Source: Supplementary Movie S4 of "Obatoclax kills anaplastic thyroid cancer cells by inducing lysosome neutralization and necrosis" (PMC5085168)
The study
The authors ask how Obatoclax, a small molecule designed to inhibit anti-apoptotic BCL2 family proteins, acts on mouse and human thyroid cancer cells.

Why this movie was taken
It follows lysosomes in living cells exposed to the drug. D445 cells (mouse thyroid cancer line, Kras G12D, Trp53 null) were incubated with 50 nM Lysotracker Deep Red for 30 min, a dye that is trapped in acidic organelles and labels lysosomes. The medium was replaced, 500 nM Obatoclax was added and imaging was started. Red is Lysotracker, detected in the Cy5 channel; Obatoclax is itself fluorescent and its green channel is in a separate movie. Companion movies show cells with Lysotracker alone and with Obatoclax alone. Single panel, inverted widefield-type microscope stand (Olympus IX71), one image per minute, 41 frames; printed clock from 1 to 41 min. No scale bar is visible.

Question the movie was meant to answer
Does the Lysotracker signal change in number, brightness or distribution during Obatoclax exposure, and if so when and how?

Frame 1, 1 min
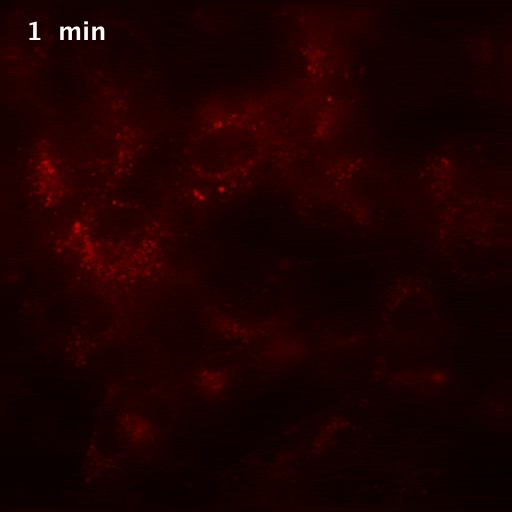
These thyroid cancer cells keep their lysosomes acidic, since the V-ATPase pumps protons into the lumen, normally to around pH 4.5 to 5, where the digestive hydrolases work. Lysotracker, a weak base, crosses membranes uncharged, becomes protonated inside and is trapped, so its signal reports a held proton gradient across an intact membrane rather than lysosomal mass. At this first time point many cells still hold that gradient: discrete puncta crowd the cytoplasm, curving around dark, dye-free ovals that are probably nuclei. In the close-up, one cell packs dozens of puncta along one side of its nucleus, the usual perinuclear gathering of lysosomes carried inward along microtubules by dynein, while another rings its nucleus more sparsely. A few larger, brighter spots may be clustered or fused lysosomes. Cells differ in brightness, partly because some lie out of focus.

This is not a drug-free baseline. In the companion movie of the same field, Obatoclax's own fluorescence already marks about three quarters of the Lysotracker puncta, so the drug has reached the lysosomes. Its basic pyrroles let it be ion-trapped there, as shown in ovarian cancer cells, where it raised lysosomal pH by about 0.5 to 1 unit within 15 minutes [PMC4780728]. Because the dye medium was replaced, lost dye cannot easily be replenished, so fading could mean a rise in pH, leaky membranes, displacement by the drug, washout or bleaching.

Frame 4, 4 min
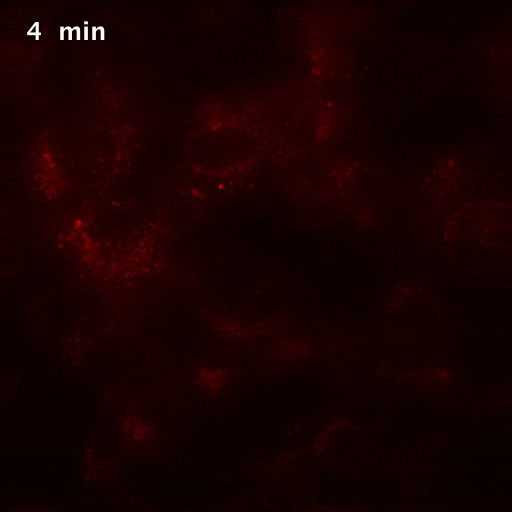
Most lysosomes still hold enough of their proton gradient to retain Lysotracker, though the dye signal is already weaker. Puncta still crowd beside the nucleus in the brightest cell and ring the nucleus of its neighbour, so their overall arrangement is maintained; small shifts among them fit ordinary local movement. The faintest puncta in dimmer cells are harder to distinguish, while several large, bright spots persist, probably because they contain more dye, so a similar fractional loss leaves them visible.

The decline is not steady: signal dips, partly recovers, then falls again, so some of it is probably focus or illumination. The haze weakens along with the puncta, and the nuclei stay dark, giving no sign of a sudden dye release into the cytosol, although diluted dye could escape detection. Puncta stand out about a quarter less than at 1 min, whereas in the companion movie with Lysotracker alone they lose only about 5% in the same three minutes, so bleaching and washout probably explain little of it. Obatoclax, already inside these lysosomes as a weak base, could be raising their pH or displacing the dye.

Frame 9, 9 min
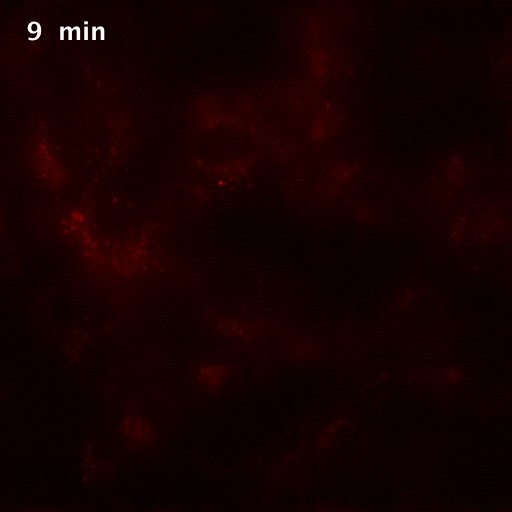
The lysosomes are losing Lysotracker over minutes rather than all at once: most clusters stay in place beside or around their nuclei, and the brightest cell still retains dye in many puncta. Fluorescence rises and falls between minutes, with a recovery at 8 min, so only the downward trend counts. Puncta now stand out a little over half as much as at 1 min, while cells with Lysotracker alone keep about nine tenths, so most of the loss is unlikely to be bleaching or washout. Obatoclax in the brightest cell's arc stays equally bright, so its lysosomes are still there and still loaded with drug as they give up the dye. This fits partial pH rise or displacement by a competing weak base better than abrupt, widespread membrane rupture; slight defocus adds to the fading.

Lysosomes differ in how they change. A small patch beside the ringed cell nearly disappears by 9 min, while a bright punctum close by persists; the patch may have lost its gradient or moved out of focus. In the brightest cell, the large spot at one end of the cluster broadens from about 7 min. This could be lysosomes gathering or fusing, or a lysosome swelling as trapped base draws in water, but many puncta are also blurrier, so defocus could contribute.

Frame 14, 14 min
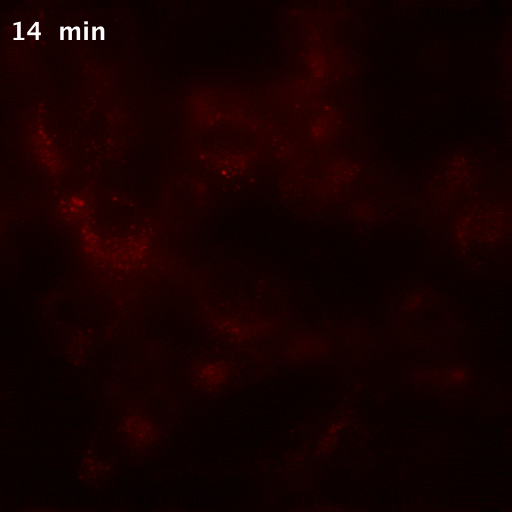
Lysosomes are holding the Lysotracker they still have: the decline has paused, and several clusters look as bright at 14 min as at 9 min, or slightly brighter. Their remaining proton gradient therefore persists, with no widespread membrane rupture, though better focus could mask a little further loss.

The clearer change is in position. In the brightest cell, the end cluster creeps steadily along the nucleus away from the main arc, while a punctum on the nucleus's opposite side barely moves; uniform stage drift cannot explain that. In the ringed cell, the bright lower puncta also move gradually inward. This is much slower than typical motor-driven lysosome runs, so slow cytoplasmic flow or a change in cell shape is more likely, with no proof that the drug causes it.

The end cluster shows several closely packed puncta at 12–13 min, making its earlier broadening more likely gathering than swelling of one lysosome; fusion remains unproven.

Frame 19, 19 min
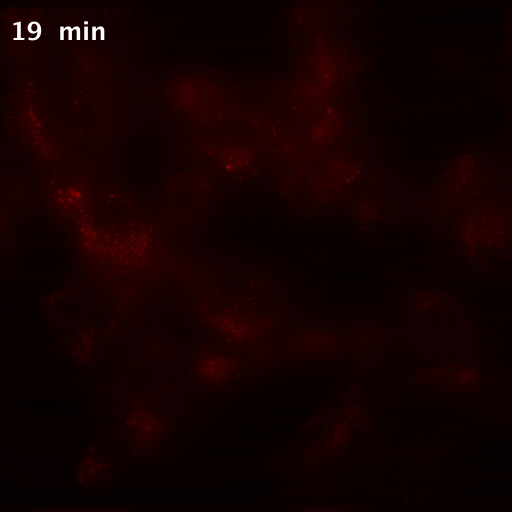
The lysosomes are being rearranged as their cells change shape, while most that were bright still hold Lysotracker. In the ringed cell, the puncta along the nucleus's far side fade from view and the bright lower group draws into a tighter patch. A blurred mass that had sat against the far side since the start now slides away from it, opening a gap, so two neighbouring cells are probably pulling apart. Obatoclax fades along that far side too, so those lysosomes have probably left the focal plane as the cell reshapes and need not have lost their acidity.

In the brightest cell, the outer edge of the arc moves in toward the nucleus, making the arc shallower. The end cluster keeps creeping away but still resolves into separate puncta, again favouring gathering over fusion. A strip in the adjacent cell shifts outward, so the movements differ between cells.

Loss is uneven: scattered puncta between that strip and the ringed cell almost vanish, whereas the dense arc and end cluster stay about as bright as at 9 min, so the pause in dye loss continues there. Weakly loaded lysosomes may fall below detection first, or lose their gradient sooner; defocus could contribute. There is still no abrupt, widespread dye release to suggest mass rupture.

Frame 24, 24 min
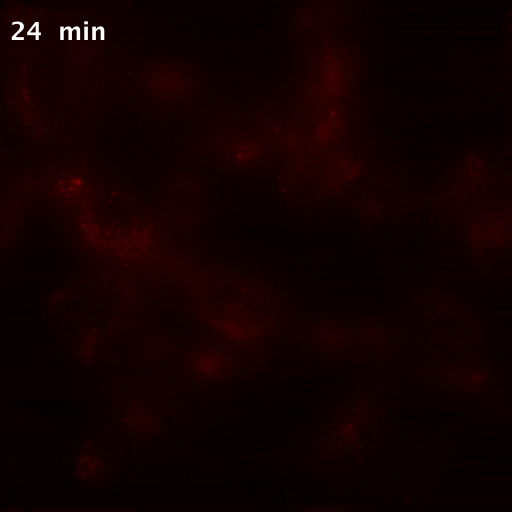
Lysosomes across the culture begin losing Lysotracker again after the pause, from about 21 min, but not equally. In the brightest cell, the puncta of the packed arc beside the nucleus lose about two fifths of their contrast since 19 min, whereas those of the end cluster lose about a fifth and still resolve clearly. Obatoclax puncta in the same arc lose much less contrast, so defocus alone does not explain the arc's fading. Simple bleaching should remove a similar fraction from both groups, so the difference hints that lysosomes differ in how well they hold their proton gradient or dye, although haze over the arc may exaggerate it. Puncta at the far side of the culture blur as well as fade, so some of the apparent loss there is optical.

The cells also keep moving. The adjacent cell's strip thins and retreats outward. The ringed cell's lower patch shrinks as the gap from the blurred mass beyond it widens, and the nucleus between them no longer shows an outline, as expected if the two cells keep contracting apart. In the companion movies, cells with Obatoclax alone also retract, while cells with Lysotracker alone stay spread, so the retraction may be a drug effect. No abrupt dye release is visible.

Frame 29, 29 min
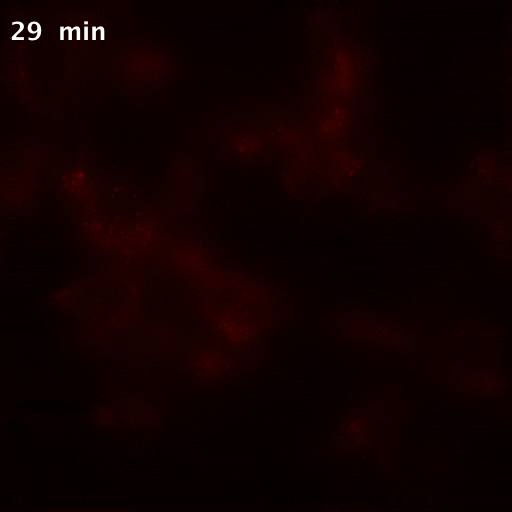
Lysosomes keep losing detectable Lysotracker, and the end cluster of the brightest cell, which had been fading more slowly than the arc, now drops too: it stays near its 24-min level to about 27 min, then loses roughly a quarter of its brightness by 29 min while still resolving into separate puncta. Its Obatoclax signal dips by less, so the fall is only partly optical. A brief recovery at 27 min, seen across the field, also shows that focus or illumination varies, yet the puncta end dimmer than they were at 24 min.

Diffuse signal between this cell and its neighbour becomes relatively more prominent as puncta fade. Obatoclax forms a blurred mass in the same place, so a thickening cell that lifts its lysosomes out of focus explains this better than dye leaking into the cytosol, and the nucleus stays dark.

Elsewhere, an isolated lysosome cluster travels toward a dim neighbouring patch, mostly from about 26 min, blurring and fading until the two nearly meet. Its Obatoclax blurs with it. This collective inward movement probably reflects retraction of a cell or cell extension that carries its lysosomes along, so the cluster's fading need not mean lost acidity.

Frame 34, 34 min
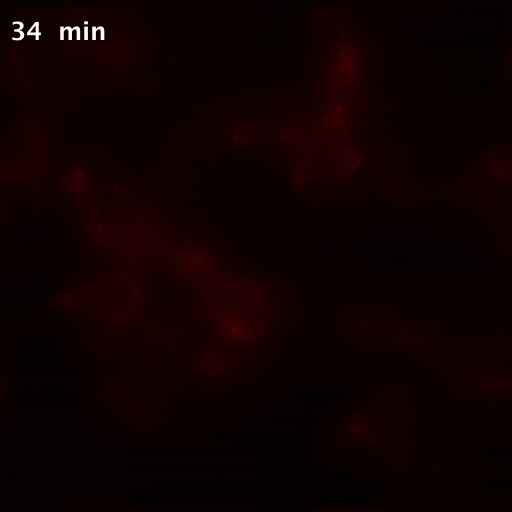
Lysosomes in the formerly brightest cell have now lost most of their distinct Lysotracker signal. The arc beside the nucleus fades from separate puncta into a weak, grainy haze, and of the few puncta across the nucleus one remains clear to 33 min and is barely visible at 34 min. The end cluster also dims and blurs but stays detectable, so it still outlasts the arc. The lysosomes themselves have not gone: in the same arc Obatoclax is as bright as at the start, and many of its puncta can still be picked out. Dye is therefore leaving lysosomes that keep the drug, which fits a partial pH rise or displacement by Obatoclax better than synchronous rupture. The drug may persist because more can enter from the medium, or because it binds lysosomal membranes, while the washed-out dye cannot be replaced.

Not every cell follows. In a neighbouring cell, the group of lysosomes along one edge of the nucleus is still as bright as at 24 min, so some there probably remain acidic. This cell is drawing together as it rounds, which packs its lysosomes more densely and could offset some loss of dye. Uniform bleaching alone cannot explain the difference between cells, but focus and cell reshaping could contribute.

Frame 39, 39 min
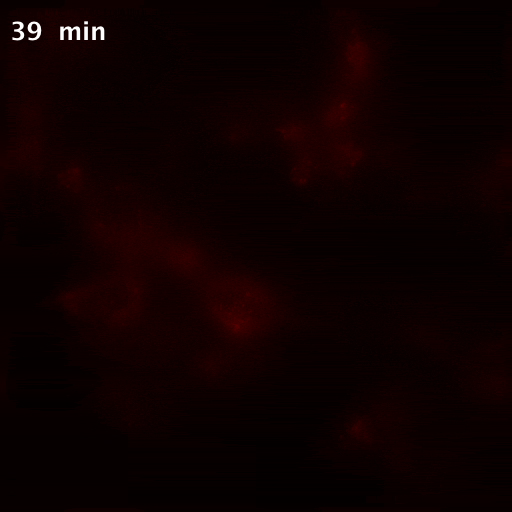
Lysosomes that still hold Lysotracker now survive as a few compact groups, while most others have faded into haze. In the clustered cells away from the formerly brightest cell, small puncta persist to 39 min, and one lobe resolves into distinct puncta from about 37 min. Little free dye should remain, so movement into focus explains this better than reacidification. An outlying patch beside them fades to a faint smear by 37 min and does not recover. Obatoclax still marks that patch, blurred and only slightly dimmer, so its lysosomes remain and have probably both lost dye and moved out of focus.

In the neighbouring cell that stayed bright, the signal remains strong and gathers into a rounder, more compact mass, with a few puncta visible against a growing haze. Obatoclax outlines the same rounding cell, so the haze is more likely lysosomes stacked above and below the focal plane than released dye.

Retention is therefore heterogeneous: 500 nM Obatoclax has not abolished detectable lysosomal acidity everywhere by 39 min. Cells with Lysotracker alone still show sharp puncta throughout at this age, so the widespread loss here is probably drug-driven.

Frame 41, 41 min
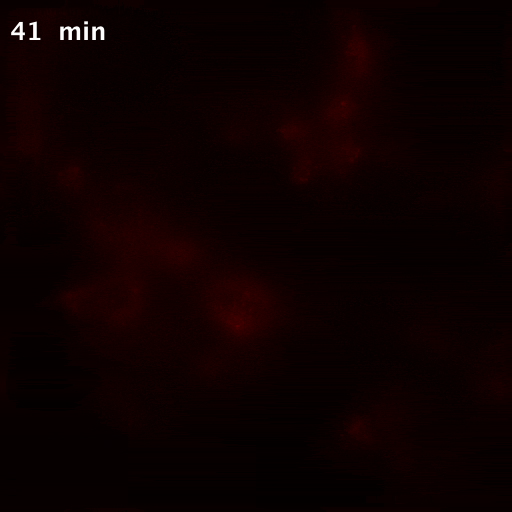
Lysosomes change little in these last two minutes: the slow loss of Lysotracker continues, with no final collapse. The brightest remaining cell keeps a compact bright patch, but the finer puncta around it are harder to separate from the haze at 41 min than at 39 min. In the clustered cells, the lower lobe's puncta stay distinct at 40 min and weaken at 41 min, and a punctum in the lobe above dims but stays visible throughout. A few lysosomes therefore probably still hold a proton gradient after about 40 min in 500 nM Obatoclax.

Across the movie, the signal declined unevenly from the first minutes, from discrete perinuclear puncta to diffuse haze with scattered survivors. Puncta end with about a third of their starting contrast, whereas in the Lysotracker-alone movie they end unchanged, so bleaching and washout are unlikely to be the main cause. Obatoclax puncta in the same field end at about half, because cells contract and leave focus, so part of the loss here is optical. In the formerly brightest cell, Obatoclax still fills the lysosomes beside the nucleus, so there they lost their dye rather than disappearing. A rise in pH or displacement of dye by the drug explains this best; slow leakage or quenching of the dye by Obatoclax is not excluded.

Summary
The V-ATPase keeps lysosomes acidic, and Lysotracker stays trapped inside only while the proton gradient and membrane hold. At 1 min, discrete puncta pack beside or around dark nuclei, and Obatoclax, seen in the companion movie of the same field, is already inside most of them. Dye signal falls over the first 9 min, pauses until about 20 min, then falls again unevenly. In the initially brightest cell, the arc beside the nucleus loses contrast by 24 min and is a grainy haze by 34 min; its end cluster fades more slowly and drops clearly after 27 min. By 41 min, a few compact groups remain, mainly in one neighbouring cell and in the clustered cells.

Obatoclax stays as bright as at the start in that arc, so its lysosomes persist while giving up the dye. With no sudden, widespread dye release, a gradual pH rise or displacement of dye by the drug fits better than synchronous rupture. In ovarian cancer cells, Obatoclax is trapped in lysosomes and raises their pH within 15 min [PMC4780728]. Meanwhile cells retract, round and pull apart, carrying lysosomes with them and taking some out of focus.

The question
Yes. Lysotracker signal falls during Obatoclax exposure. Puncta stand out about a quarter less at 4 min, about 40% less at 9 min and about 70% less by 34–41 min. In cells with Lysotracker alone they keep at least 90% of their contrast throughout, so bleaching and washout are unlikely to be the main cause. Part of the fall is optical, since Obatoclax puncta in the same field also lose about half their contrast as cells contract. The arc of the brightest cell gives the cleanest case: Lysotracker brightness falls by more than half (1 versus 34 min) while Obatoclax does not fall. Fewer puncta can be detected, but this is not a count of lysosomes lost. Distribution shifts from many perinuclear puncta (1 min) to a few compact groups (34 and 41 min), through uneven fading and cell contraction; no consistent redistribution within cells is established. There is no drug-free baseline, and each condition is a single field. Quenching of the dye by Obatoclax is not excluded.

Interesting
1. Lysosomes in one cell lose dye at different rates: from 19 to 24 min, arc puncta lose about two fifths of their contrast and end-cluster puncta about a fifth. They could differ in proton pumping, leak or starting dye load. Obatoclax puncta in the arc lose less contrast, so defocus is not the whole cause, but haze may exaggerate the difference. Confidence is moderate. Ratiometric pH imaging in z-stacks, tracking single lysosomes, would test this.

2. Obatoclax stays in lysosomes that have lost Lysotracker (arc at 34 and 41 min). Enough acidity may remain to trap the drug, which can re-enter from the medium, or it may bind lysosomal membranes. Confidence is moderate to high in the observation, low in its cause. Washing out the drug, or adding bafilomycin to collapse the gradient, while imaging Obatoclax and a pH sensor would separate these.

3. Cells retract and pull apart: the ringed cell's pattern collapses into a small patch by 24 min, and that patch moves toward its neighbours and fades by 34 min. Cells with Obatoclax alone also retract and leave gaps by 29–41 min, while cells with Lysotracker alone stay spread. Confidence is high for movement and moderate for a drug effect, because light exciting the drug could itself harm the cells. A membrane marker with vehicle and unilluminated drug controls would test it.

